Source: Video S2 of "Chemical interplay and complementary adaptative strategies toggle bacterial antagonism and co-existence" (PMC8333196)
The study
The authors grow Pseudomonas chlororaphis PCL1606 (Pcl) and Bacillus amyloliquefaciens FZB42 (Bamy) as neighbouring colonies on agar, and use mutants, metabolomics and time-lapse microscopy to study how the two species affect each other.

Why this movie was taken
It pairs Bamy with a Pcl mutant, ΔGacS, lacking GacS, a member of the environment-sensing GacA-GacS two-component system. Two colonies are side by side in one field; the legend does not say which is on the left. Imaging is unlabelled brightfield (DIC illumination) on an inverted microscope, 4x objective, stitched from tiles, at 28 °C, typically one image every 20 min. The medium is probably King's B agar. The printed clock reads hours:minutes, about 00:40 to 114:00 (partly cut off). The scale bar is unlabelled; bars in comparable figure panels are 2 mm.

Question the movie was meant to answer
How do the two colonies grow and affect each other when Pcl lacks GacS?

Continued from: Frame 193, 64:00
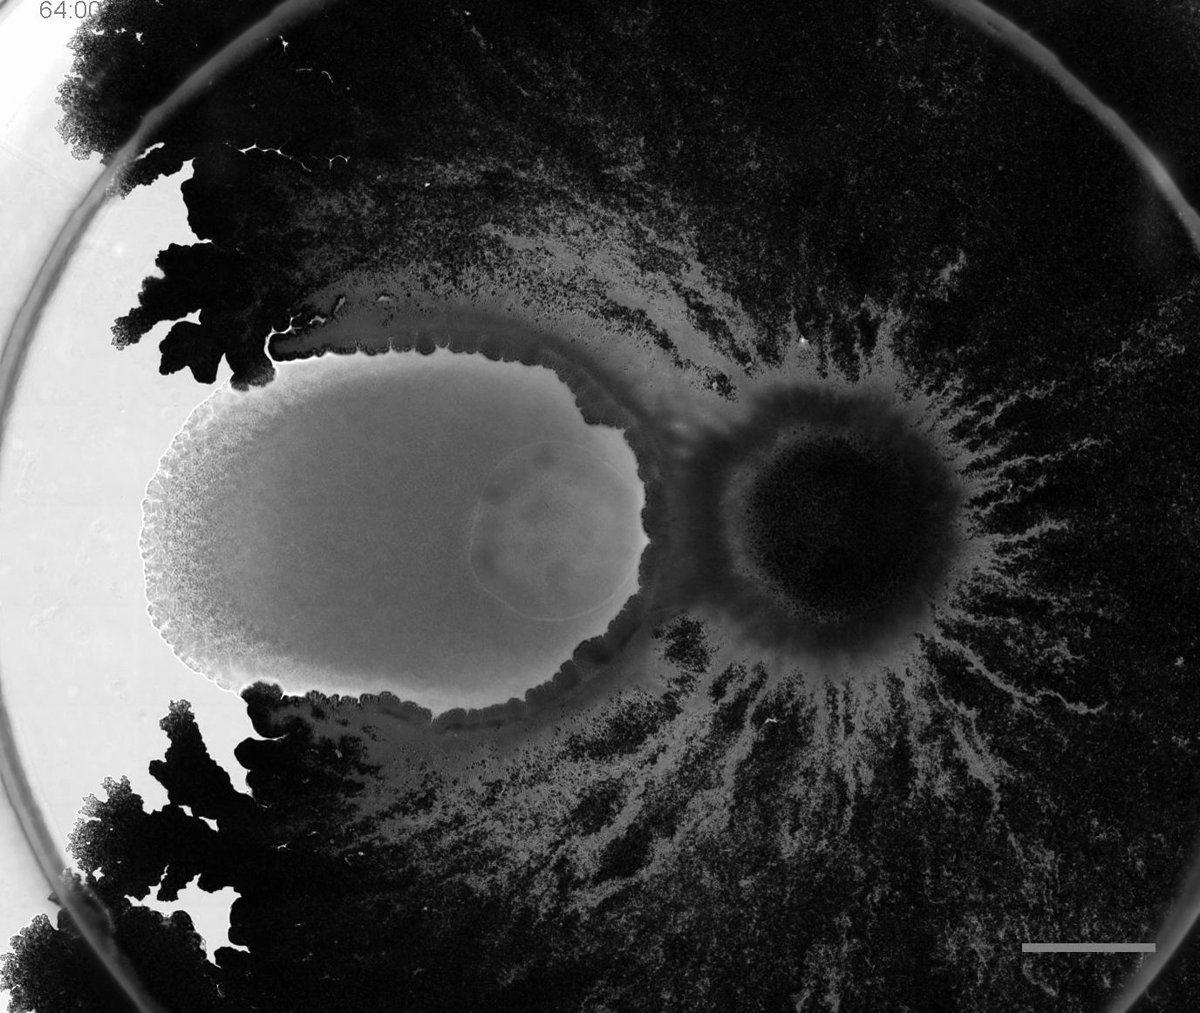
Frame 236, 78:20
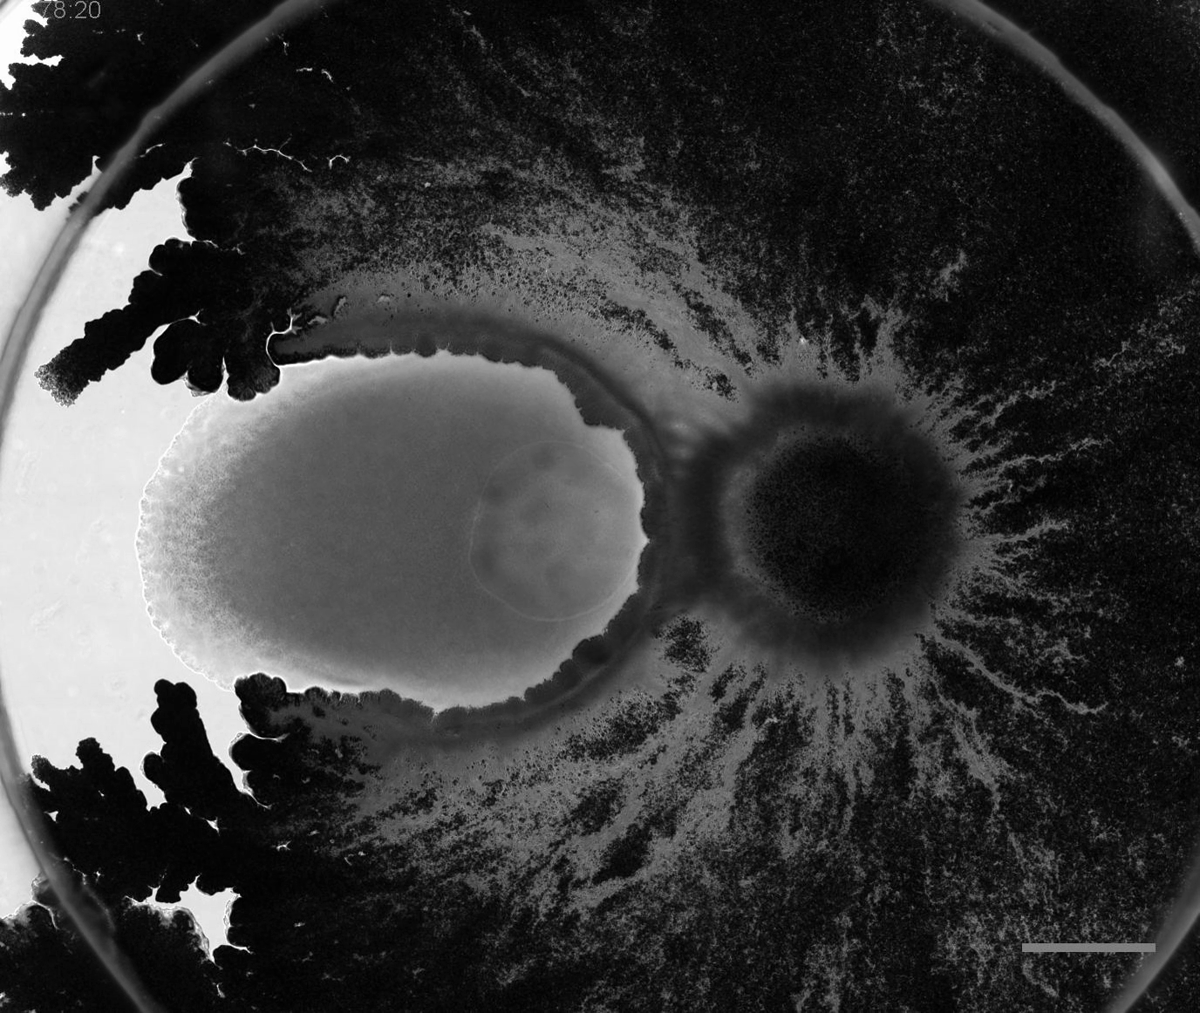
Probable Pcl ΔGacS stops spreading, while probable Bamy advances through a few favoured branches. Pcl's free front moves less than 0.1 mm (if the bar is 2 mm) and halts at about 67:00, although open agar lies ahead. Physical confinement therefore cannot explain the arrest at the centre of that front; exhausted nutrients, drying or diffusible Bamy inhibitors could. Pcl's interior becomes denser, but from about 72:00 the strip just behind its stalled edge turns paler. Cells may be accumulating inside while the margin thins or disperses; whether margin cells die is not visible.

One Bamy branch extends about 1.4 mm, roughly 0.1 mm/h, diagonally into the agar ahead of Pcl, keeping a thin granular tip that fills in behind. Neighbouring lobes beside Pcl mostly thicken and round off, suggesting spreading is giving way to local packing. From about 71:00, however, one rounded lobe near Pcl's upper corner puts out a thin, pale fringe that keeps widening to 78:20. It may be a few cells resuming spreading, or seeping fluid or matrix. The contact border and Bamy's core barely change, so Bamy still outflanks Pcl without visibly invading it.

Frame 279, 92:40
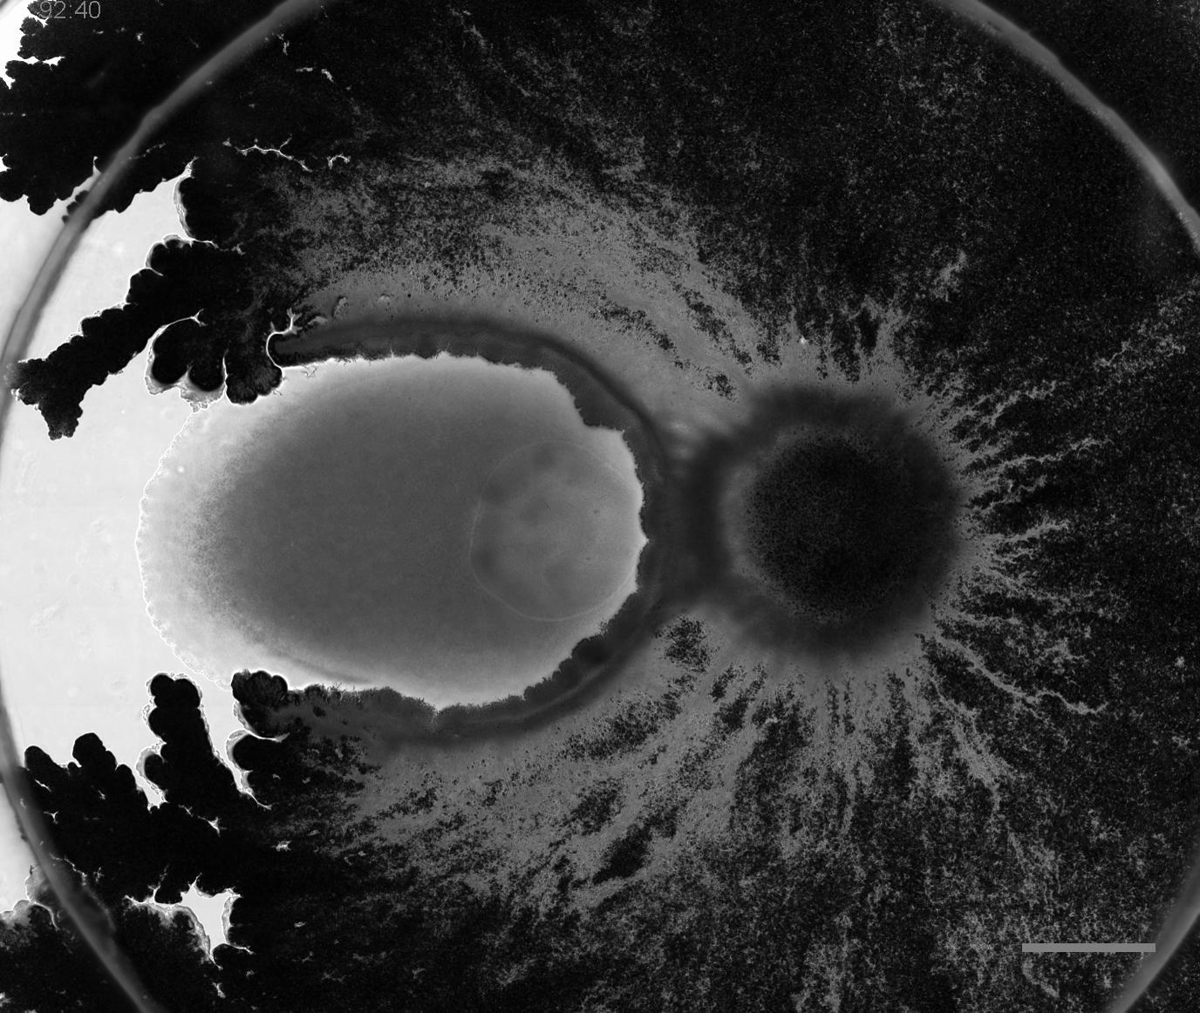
Both colonies have now nearly stopped spreading. Probable Bamy's favoured branch forks as it leaves its diagonal path, gaining about 0.4-0.5 mm (if the bar is 2 mm), mostly before 85:20; its tips then creep and lose most of their thin granular margin as cells fill in. Probable Pcl ΔGacS's free front gains nothing measurable. With open agar still ahead of both, exhausted nutrients or drying is now a likelier shared cause than inhibition of one colony by the other, though accumulated metabolites could contribute.

Growth has not ceased everywhere. The pale fringe near Pcl's upper corner keeps widening, and similar fringes emerge from other rounded, stalled lobes and enter the clefts. They may be a subpopulation resuming spreading; seeping fluid or matrix is also possible. A few fine projections now mark the contact edges, too small to call invasion.

Pcl separates into two zones. Its interior still darkens, with a denser band inside one flank, but the broad strip behind the stalled front goes on paling, so the dense region's outer limit draws back from the edge. Marginal cells may be thinning, dispersing or lysing; brightfield cannot separate these.

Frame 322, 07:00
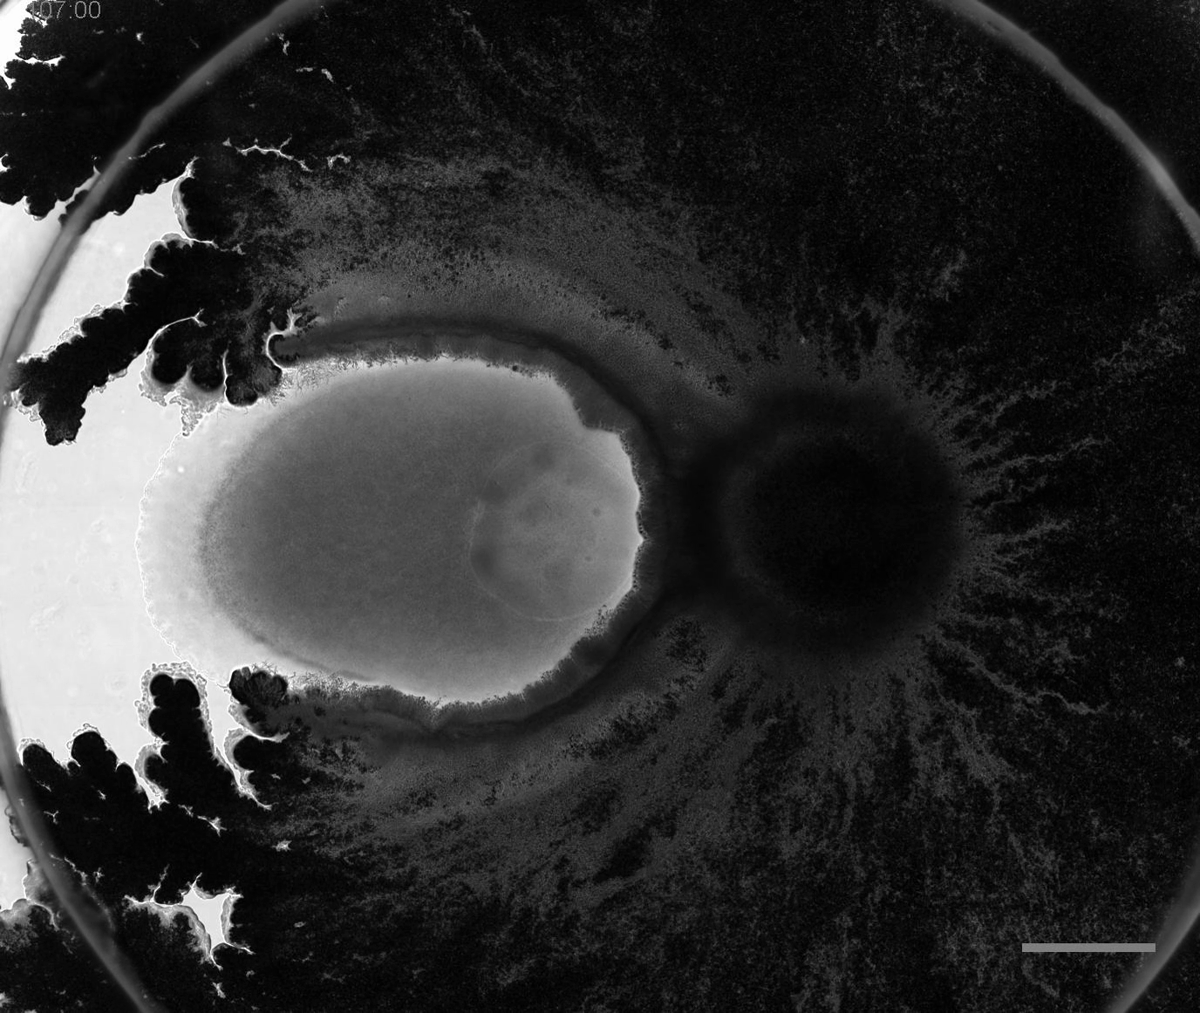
By 107:00, probable Bamy has undergone a new internal change while its main front stays stalled. After a slight paling at about 90:00-94:00, the old core and thin zone begin to darken near 96:00, first on the side away from Pcl ΔGacS. The change reaches the core at about 100:00, then the contact border and inner flanks by roughly 103:00-106:00, hiding the core's grain. Neither Pcl nor the bare agar darkens to match, and the sweep across the colony also rules out dimmer illumination. Late sporulation, matrix, pigment or altered surface wetness could make the cells block more light; brightfield cannot separate these, but the spatial order suggests a condition that reaches cells near Pcl last.

The pale fringes around Bamy's lobes widen to roughly 0.1-0.2 mm (if the bar is 2 mm) and become granular, favouring renewed growth or spreading by cells over seeping fluid. A patch now reaches the margin of Pcl near the upper contact corner. Fine projections also roughen more of the contact edge, so shallow ingrowth into Pcl is plausible, though altered Pcl cells remain possible.

Pcl's free front has not moved. Its dense interior gains a sharper boundary, now nearly 1 mm behind that front, while the margin outside it keeps paling. Pcl thus seems to be losing cells or material at its edge rather than thickening toward it; no widespread lysis is evident inside.

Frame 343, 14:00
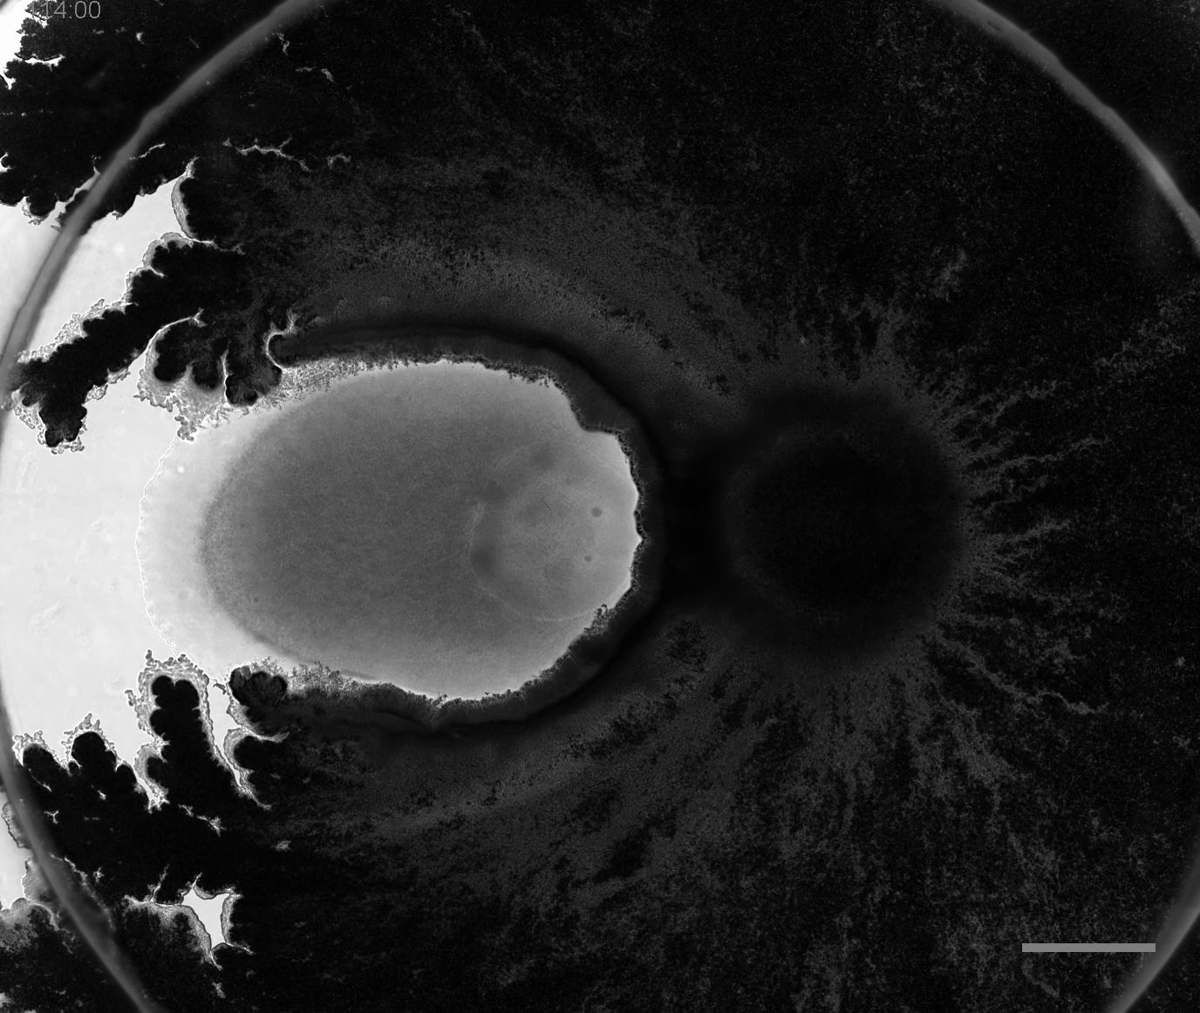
Probable Bamy is spreading again, in a thin secondary growth form rather than as its original dense front. Its granular fringes extend another 0.1-0.3 mm in places (if the bar is 2 mm). They now also wrap the favoured branch's stalled tip and lobes that were smooth at 107:00. Such late, patchy escape could reflect a subpopulation using nutrients released by older cells, or variants that tolerate depletion.

Along both flanks, fine projections thicken into a granular band as Pcl ΔGacS's smooth margin retreats by under 0.1 mm; smaller projections also roughen the edge facing Bamy's core. This strengthens the case for shallow Bamy ingrowth, although altered Pcl cells remain possible. Two small dark spots in Pcl's founding area also become clearer, perhaps as local piling or secondary microcolonies.

Bamy's darkening completes its sweep into the flank regions nearest its outer front, which change last, and keeps deepening beside Pcl. Pcl's free front stays arrested, its margin remains pale, and its dense interior has not regained the lost strip and becomes slightly paler. By 114:00, Bamy has outflanked Pcl and probably begun nibbling its margin, but Pcl's interior persists without complete clearing.

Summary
Two bacterial populations compete for agar by turning nutrients into biomass, spreading and releasing diffusible products. The granular colony is probably Bamy and the smooth one Pcl ΔGacS. Both build visible colonies by 05:40 and touch at about 09:00. Bamy then accelerates over open agar to about 0.5 mm/h (if the bar is 2 mm) and wraps around Pcl's flanks by 21:00, while Pcl's free edge advances about 0.1 mm/h. A lobed band appears on Pcl's side of the contact from about 15:00-17:00, widens along the flanks to 35:20, then mostly stalls. By 49:40-64:00 Bamy's front slows and branches, and confined Pcl grows forward into a dome. Pcl's free front stops at about 67:00 and its margin then pales; Bamy's front nearly stops by 92:40, probably through nutrient loss, drying or accumulated products. From about 71:00 thin fringes emerge from Bamy's stalled lobes. From about 96:00 a darkening sweeps through Bamy's older zones toward Pcl, whose flank margins retreat slightly by 114:00. Pcl's interior persists.

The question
The movie answers this partly. Without GacS, Pcl still forms a colony, but probable Bamy touches, outgrows and outflanks it (21:00, 49:40). Each restrains the other locally: the facing fronts barely move after contact, Bamy's lobes nearest Pcl slow most (64:00), and Pcl's growth is channelled forward. The band present by 21:00 and the retreating margins at 114:00 fit shallow Bamy ingrowth, but not wholesale takeover. In the paper's companion movie, which appears to pair Bamy with wild-type Pcl, an agar gap persists and Bamy's facing growth turns sparse. That contrast suggests GacS is needed to hold Bamy off, as does the loss of an antimicrobial resorcinol in a PCL1606 gacS mutant in other work, where its colonies are also smooth (PMC6403133). One movie of each cannot prove it, and there is no single-colony control here. Strain identity rests on morphology, and brightfield cannot separate antibiotics from nutrient depletion or report cell death.

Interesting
1. Bamy's stalled lobes release thin granular fringes from about 71:00, spreading to more sites by 114:00. A dormant subpopulation, spreading variants or nutrients from dying cells could explain this. Renewed growth or spreading is likely; its cause is a guess. Sequence and re-spot fringe cells, and image spore and motility reporters.

2. Bamy darkens in order: from about 96:00 on the side away from Pcl, about 100:00 in the old core, then at the border and last in the flanks near its front (compare 92:40, 107:00 and 114:00). Sporulation, matrix, pigment or wetness are possible. The sweep is clear, its cause unknown. Use sporulation and matrix reporters, spore counts, sporulation mutants and a Bamy-only colony.

3. Pcl's front arrests with agar still open ahead, then its margin pales from about 72:00 while the dense interior draws back behind a sharp boundary nearly 1 mm from the edge. Margin cells may thin, disperse or die. The pattern is clear; starvation, drying or Bamy inhibitors all remain possible. Compare Pcl alone, add a viability dye and nutrients ahead of the front, and pair it with Bamy lacking lipopeptides or polyketides.

